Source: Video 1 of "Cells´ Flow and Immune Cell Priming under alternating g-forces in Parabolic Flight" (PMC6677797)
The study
The authors pump human peripheral blood mononuclear cells (PBMCs, isolated from donor blood) through a flow-chamber aboard an aircraft flying parabolas, and compare how they travel over an adhesive surface at 1 g, hypergravity (1.8 g) and microgravity. Separate whole blood assays test responses to antigens.

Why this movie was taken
It is the representative 1 g recording made during the flight campaign; a companion video covers microgravity. The chamber slide is coated with the adhesion molecules ICAM1 and PSGL-1. Cell suspension is pumped at 0.4 ml/min (calculated shear stress near the slide 0.05 Pa) and recorded near the inlet with a 40× objective and CCD camera. Single greyscale panel, with no fluorescent marker described; camera name, date, clock and red REC sign are overlays. Numbers 1-5 were added by the authors to mark example cells. The clock runs from 07:36:00 to 07:36:30 (30 s). No scale bar; flow direction and the large stationary structures are not identified in the paper.

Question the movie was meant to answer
How do PBMCs move through the chamber and interact with the coated surface at 1 g?

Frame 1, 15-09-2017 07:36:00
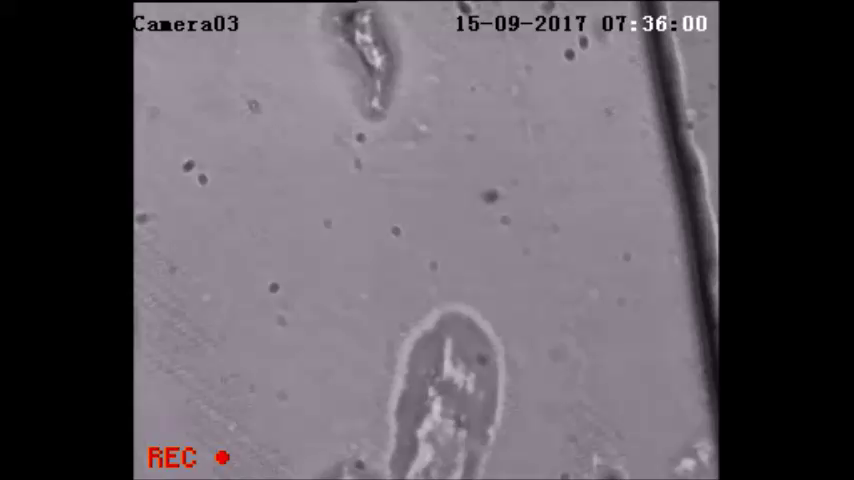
PBMCs, mainly lymphocytes with some monocytes, are to be carried over a slide that stands in for a vessel wall. In vivo, white cells leave blood flow in stages: selectin bonds form and break fast enough to let a cell roll, then chemokine-activated integrins hold it firmly. Here the slide offers PSGL-1, which L-selectin on the PBMCs can bind, and ICAM1, the ligand for their integrin LFA-1. There is no endothelium, so arrest would depend largely on how active the integrins already are. The 0.05 Pa shear is gentle and falls inside the 0.03-0.1 Pa range given for the threshold at which L-selectin starts to hold cells (PMC6527602). Gravity probably matters by settling the slightly dense cells into reach of the coating; this recording sets the 1 g baseline.

At the start, no PBMC can be identified with confidence. Most of the small crisp dark dots, including the close pairs, sit at the same places in the companion recording of a different field, so they are dust in the imaging path rather than cells. A few fainter dots and the larger one between the two bright-cored bodies are absent there, so they probably lie on this slide; they could be debris, platelets or cell remnants. The large bright-cored bodies and the long dark edge are far bigger than any PBMC and remain unidentified.

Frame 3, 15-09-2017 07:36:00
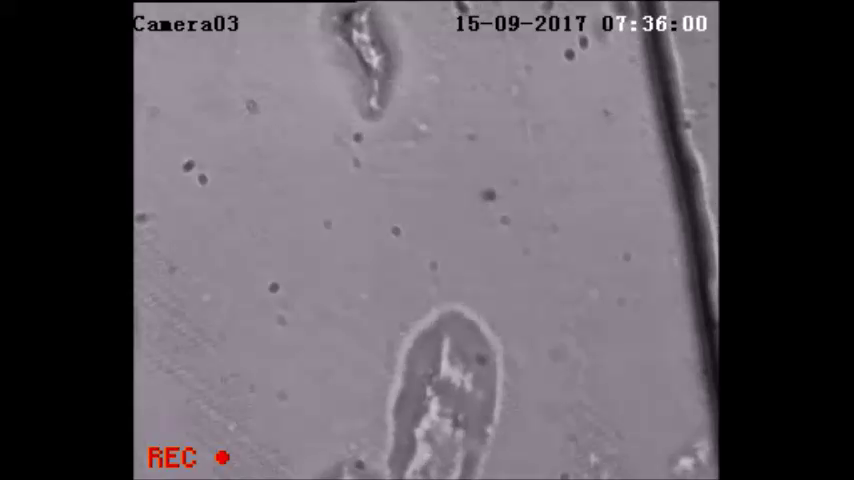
No PBMC crosses the coating in this fraction of a second. The few dots that seem to shift, such as the one just below the upper bright-cored body, move together with that body and the long edge, while the dust dots in the imaging path stay still. The slide is therefore probably trembling slightly relative to the camera, as aircraft vibration would cause; nothing is crawling or rolling.

The stillness says nothing yet about adhesion, because the fixed dots are mostly not cells. At 0.05 Pa in a watery medium, a cell skimming freely just above the slide would be expected to travel roughly 100-200 µm/s, so even in the 0.07 s or so between these frames it would move about one cell diameter. With no such cell in view, the flow itself is not visible, and LFA-1 on ICAM1 or L-selectin on PSGL-1 cannot be judged.

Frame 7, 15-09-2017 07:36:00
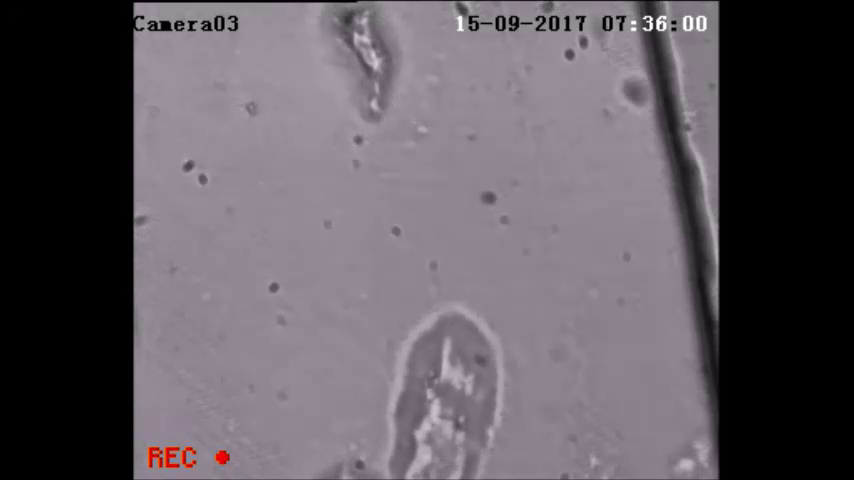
The pump-driven flow is now visible. A suspended body, probably a PBMC riding above the slide, sweeps in beside the long edge and travels roughly parallel to it, from the upper bright-cored body's end of the field toward the lower one's. It covers about two of its own widths in less than a tenth of a second. It is about twice as wide as the dust dots, blurred and haloed. A monocyte, small aggregate or debris would also fit.

Its blur suggests a height different from that of the sharp marks on the slide, where fluid would move faster than at the wall. It shows no slowing or tethering, and if it is well above the coating, its receptors could not reach PSGL-1 or ICAM1. The fixed dots give no contrasting population of arrested cells: most are in the imaging path, and the few on the slide tremble with it. So far the only likely cell in view is moving freely.

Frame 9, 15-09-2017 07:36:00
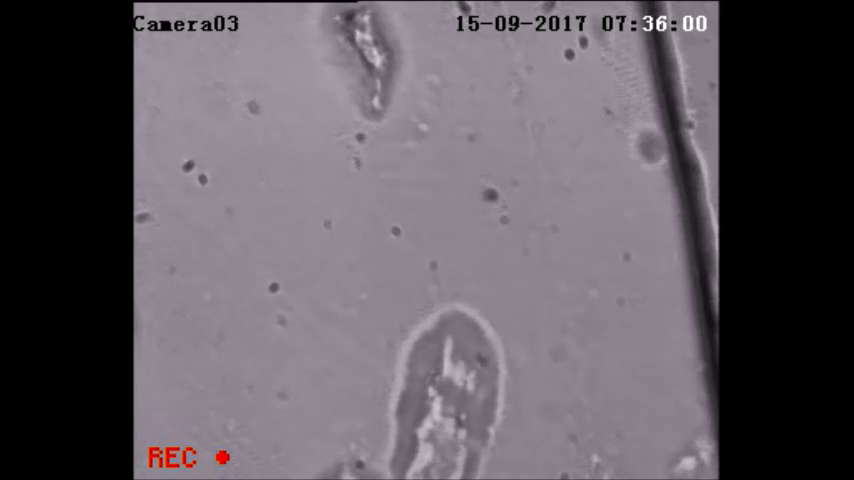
The flow carries the blurred traveller on along the dark edge by a little more than two of its own widths. Its path stays nearly parallel to the edge, as expected if fluid is guided along that boundary. It remains rounded and out of focus, so nothing suggests that it is settling toward the coating. Selectin bonds form only when membranes come within tens of nanometres, so a cell well above the slide would have no chance to tether. The comb-like streak behind it is a video artefact, not a membrane tether.

No second cell is moving, and the fixed dots neither gain nor lose a member. Because most of them are dust in the imaging path, their fixity does not show a surface-held population of PBMCs. What this moment supports is free carriage of one suspended cell; it does not yet test whether cells that come closer to PSGL-1 and ICAM1 slow down.

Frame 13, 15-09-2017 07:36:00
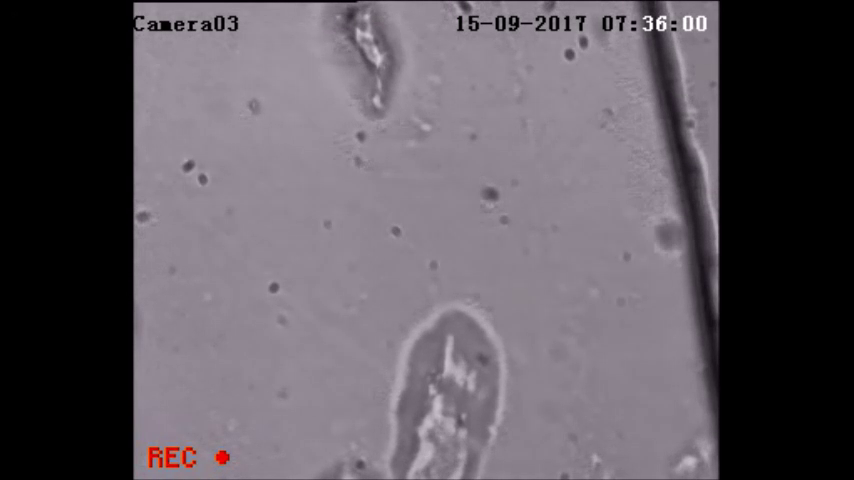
The flow is still carrying the blurred body alongside the dark edge without any sign of capture. It advances nearly four of its own widths over this interval. Its second step looks almost twice as long as its first, but repeated camera frames explain this: the shorter step spans half as much real time, and the corrected pace is steady at roughly 30 of its own widths per second. If it is 8-10 µm wide, that is about 250-330 µm/s. It shows none of the abrupt slowing or stop-and-go motion expected when selectin bonds form and break.

Although it passes close beside the edge in projection, it does not catch there, so the two may lie at different heights. Its fainter outline could reflect a small change in height or video compression. No cell is left behind in its track, and the fixed dust dots give no evidence either way about LFA-1-mediated arrest.

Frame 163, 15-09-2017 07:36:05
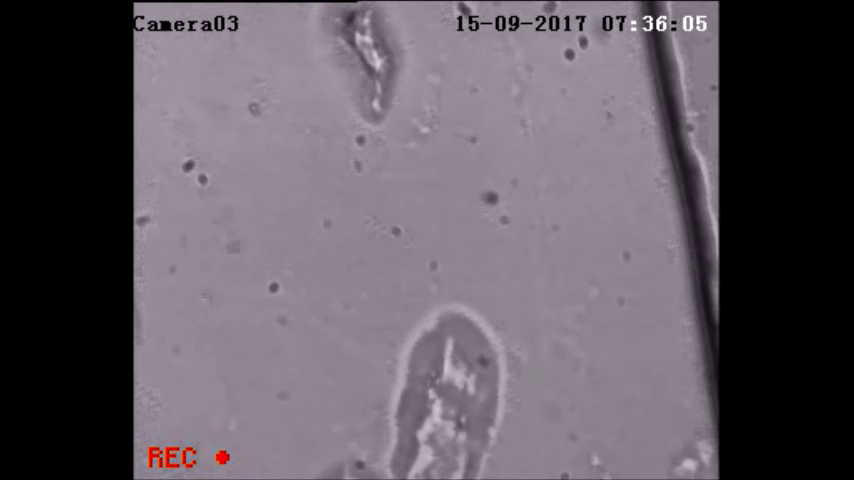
The coating now appears to slow some PBMCs briefly while the flow carries most straight past. The authors' first marked cell, at about 2 s, advances in small uneven steps, averaging only a quarter of the speed of a cell that ran nearly the same lane moments earlier, then speeds up and slows again before leaving. The second marked cell arrives at about 4 s at nearly the free speed, drops to roughly a sixth of it for about a tenth of a second in open field, then regains it.

If cells are 8-10 µm wide, free cells move at about 350-440 µm/s, the first marked cell averages about 90-110 µm/s while slow, and the second falls to about 50 µm/s. In other work at this shear stress, under 125 µm/s counted as selectin rolling (PMC5663538). Short L-selectin tethers to PSGL-1 therefore fit, though nonspecific contact with the slide would too.

Around 5 s a larger body, faster still, sweeps across the lower bright-cored body, passing over or under it, so that structure is probably not a full-height barrier. No PBMC stays. The travellers are at least twice as wide as the fixed dust dots.

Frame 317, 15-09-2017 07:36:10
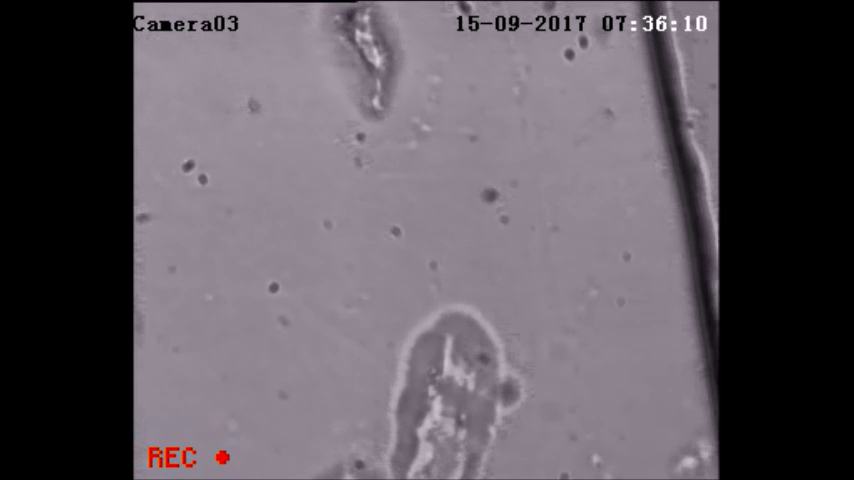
The authors' third marked cell, probably a PBMC, moves across the coating in stop-and-go fashion and is then held back at the shoulder of the lower bright-cored structure. In the second before it arrives, still in open field, it averages about a quarter of the free cells' speed and several times almost halts before moving on. At the margin it creeps only a little more than one of its own widths in roughly half a second, then slips around the flank and speeds up several-fold. Meanwhile another cell crosses the same structure at full speed, over or under it.

Slow fluid around an obstacle, or friction on a rough margin, could explain the creeping there, but not the near-halts upstream. Those fit brief L-selectin bonds to PSGL-1 forming and breaking close to the slide, with nonspecific sticking as the alternative; no label shows which receptor acts. The cell stays rounded, so neither spreading nor firm LFA-1 arrest is evident.

Because it follows the margin rather than crossing, this cell probably travels lower than the one that passes the structure freely, which would also put it within reach of the coating.

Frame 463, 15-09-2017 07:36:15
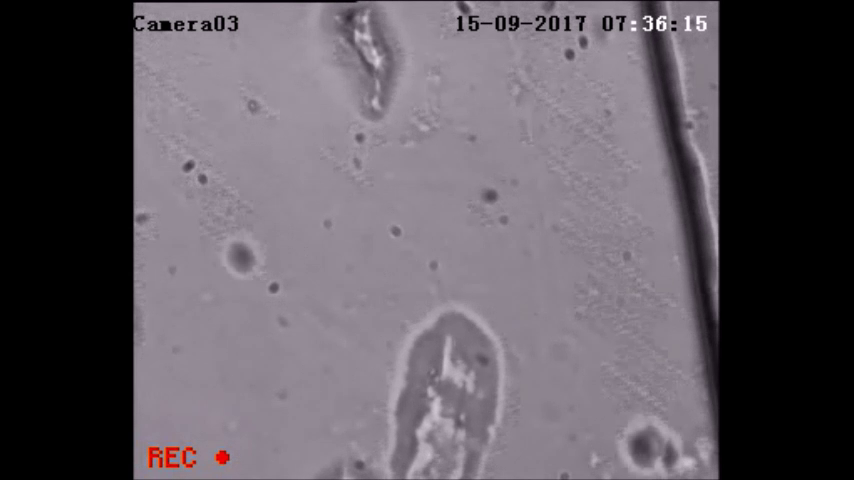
Flow is carrying PBMCs past the coating at different speeds, again without capture. A single rounded cell enters far from the dark edge, while a larger cell with a smaller partner enters beside it. Over the same fraction of a second, the pair travels nearly twice as far. It probably rides in faster fluid, higher above the slide, though its greater size could contribute.

The pair stays together as its smaller member swings from the upstream side toward the downstream side, as expected for a doublet tumbling in shear. The partner could be a small lymphocyte, platelet or cell fragment; adhesion is likely but unproven.

Both travellers take their one short step at the same moment, when a repeated camera frame halves the real interval, so their pace is steady and shows no tether release. That contrasts with the third marked cell, whose halts did not follow this shared rhythm. It has now left the field, so its retention was temporary and the coating holds no cell from the past five seconds.

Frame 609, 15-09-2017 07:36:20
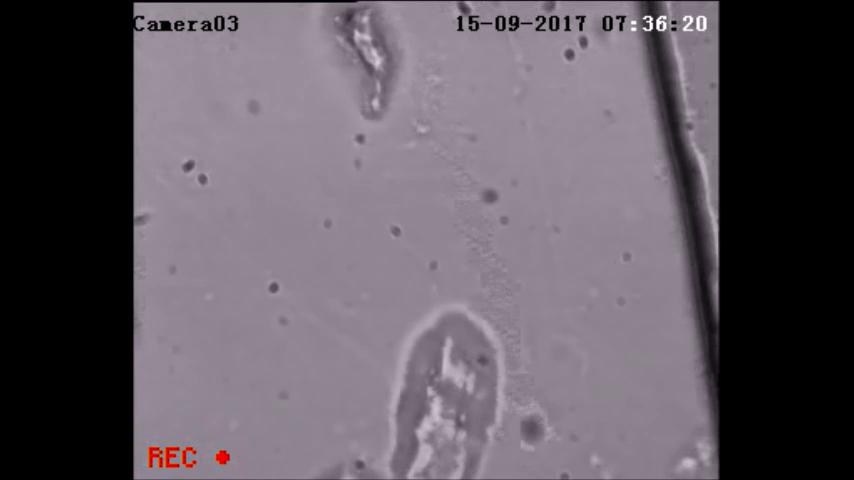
Flow continues to carry PBMCs through without capture, but not all at the free speed. The authors' fourth marked cell, at about 17 s, passes along the dark edge at roughly half the speed of most cells, about 180-220 µm/s if it is 8-10 µm wide. It keeps that pace without pauses, so a low path or slower fluid beside the edge explains it at least as well as the rolling the authors assign to it.

At 20 s another rounded cell clears the lower bright-cored structure, covering about 14 of its own widths in 0.4 s, or 280-350 µm/s. That is well above the 125 µm/s used in other work to bound selectin rolling at this shear stress (PMC5663538). It skirts the flank without the delay seen at 10 s, so that margin does not hold every cell; height, distance or stickiness could decide. Its short step in open field is a frame-timing effect rather than a tether.

Lymphocytes sink only about 1-2 µm/s in other work, so 1 g would lower such a cell by about a micrometre or two while it crosses. Near the inlet, many cells may not yet have settled into receptor range.

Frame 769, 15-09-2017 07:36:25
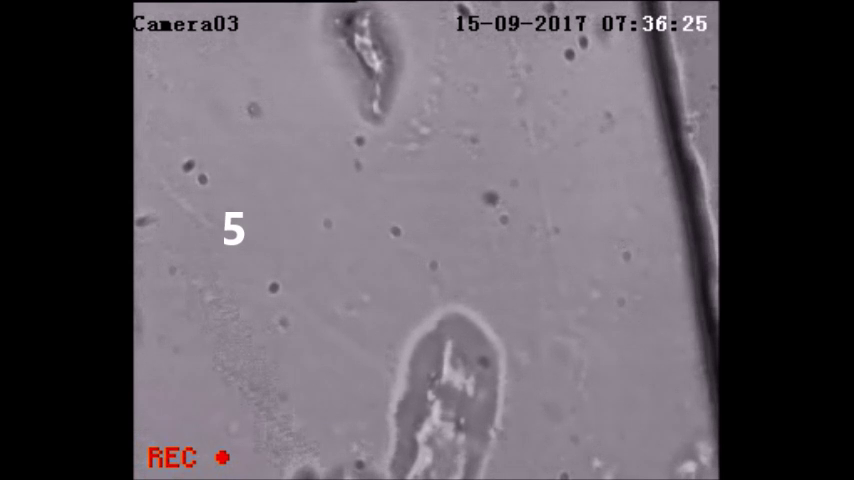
The authors' fifth marked cell shows a real change of pace as it passes over the coating, so this is not uniform free transport. The round, haloed PBMC enters slowly, then speeds up about fourfold from its slowest step, holds that pace for roughly a quarter of a second, and slows to about half just before leaving. Frame timing alone cannot cause this, because its long steps run over several frames in a row, while a cell crossing about a second earlier keeps an even pace.

If it is 8-10 µm wide, its slow phase falls to about 70-90 µm/s and its fast phase reaches about 260-330 µm/s. The slow phase lies in the range assigned to selectin rolling at this shear stress elsewhere (PMC5663538), so release from brief L-selectin tethers to PSGL-1 is plausible. Contact with an uneven surface could also hold it back. It stays round, with no arrest or spreading.

Its path slants toward the lower structure's side more steeply than the dark edge does, so the flow is not parallel to that edge everywhere; obstacles may bend it. Other cells crossing since 20 s run freely, and none has remained.

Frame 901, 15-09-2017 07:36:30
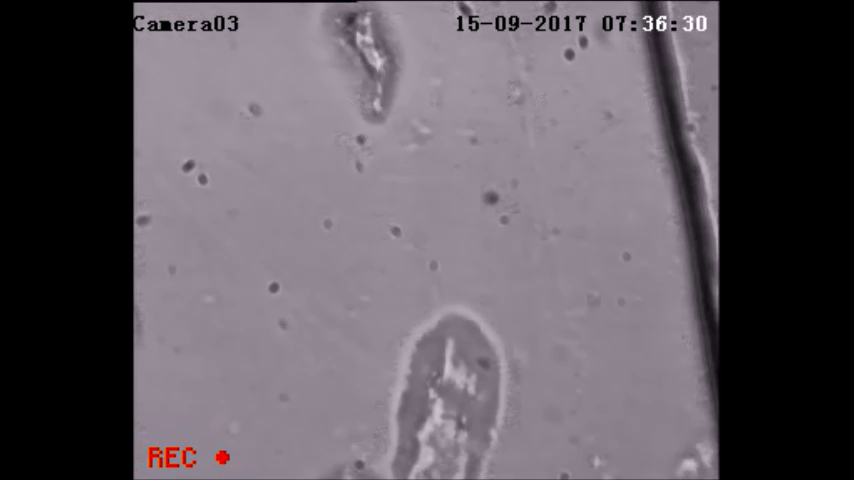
The coating ends the 30 s with no cell captured. After the fifth marked cell left, at least six more PBMC-sized bodies crossed at free speed, and no new body has appeared on the slide. The final half second is empty; in so sparse a suspension, that is probably a gap between cells rather than stopped flow.

Two limits probably combine. Many cells near the inlet may travel too high for L-selectin to reach PSGL-1, and where tethers do form they seem to last only tenths of a second at this gentle shear, close to the L-selectin threshold. Firm arrest also needs active LFA-1. In other work, most LFA-1 on resting monocytes is bent and inactive (PMC4063950), so contact with ICAM1 need not hold a cell without a chemokine or other activating signal.

The 1 g baseline here is thus mixed: most cells pass freely, while a minority slow or move in stop-and-go fashion and then go on. Whether gravity changes that minority requires the microgravity recording.

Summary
PBMCs from the pump ride in sheared fluid over PSGL-1 and ICAM1. L-selectin tethers would have to slow them before active LFA-1 could hold them, and both need membrane contact, which settling at 1 g should favour.

Most cells, more than twenty in 30 s, cross the field rounded and at an even pace, often about 350-440 µm/s if they are 8-10 µm wide. The authors' five marked cells are slower. The first, at 2 s, averages a quarter of the speed of a cell in nearly the same lane. The second, at 4 s, drops to about a sixth of its speed for a tenth of a second, then recovers. The third, at 9-10 s, nearly halts several times in open field, creeps along the lower structure's shoulder, and slips away. The fourth, at 17 s, moves steadily at about half speed along the dark edge. The fifth, at 25 s, starts slowly, accelerates about fourfold and slows again. By 30 s no cell had been retained.

The crisp dark dots that never move are dust in the imaging path: they sit at the same places in the companion recording of another field. They are not arrested PBMCs. The long edge and large structures tremble together without drifting, so small shared shifts are vibration, not crawling.

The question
The movie answers this partly. At 1 g, most PBMCs travel freely with the flow, while a minority slow or move in stop-and-go fashion and leave; none arrests. The slow phases of the first, second, third and fifth marked cells fall below the 125 µm/s that bounded selectin rolling at the same shear stress in other work (PMC5663538). They are therefore compatible with brief rolling or tethering, as the authors' marking claims. The fourth cell is less convincing, because its pace is even.

The movie does not settle which bond acts. There is no label, blocking antibody or uncoated control, so nonspecific contact remains possible. Cell height is unknown and the scale rests on assumed cell size, although speed ratios do not. It cannot show any effect of gravity by itself.

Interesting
1. The second, third and fifth marked cells change speed several-fold within about a tenth of a second in open field, while free cells keep an even pace. Brief L-selectin bonds to PSGL-1 are a likely cause. Confidence in the speed changes is good, in the cause low to moderate. L-selectin or LFA-1 blockade, and an uncoated slide with tracer beads, would separate bonds from friction and slow fluid.

2. Cells passing at the same time at 15 s differed nearly twofold in speed, probably because they rode at different heights, although cell size may contribute. Confidence is moderate. Height-resolved tracking of stained monocytes and lymphocytes, near the inlet and farther downstream, would test whether settling controls access to the coating.

3. The 15 s doublet stayed together while its smaller member swung around. This suggests adhesion, perhaps to a platelet, which could change how a cell tethers because platelets carry P-selectin. Confidence in the pairing is moderate, in the partner's identity low. CD41 and CD45 staining would identify it.

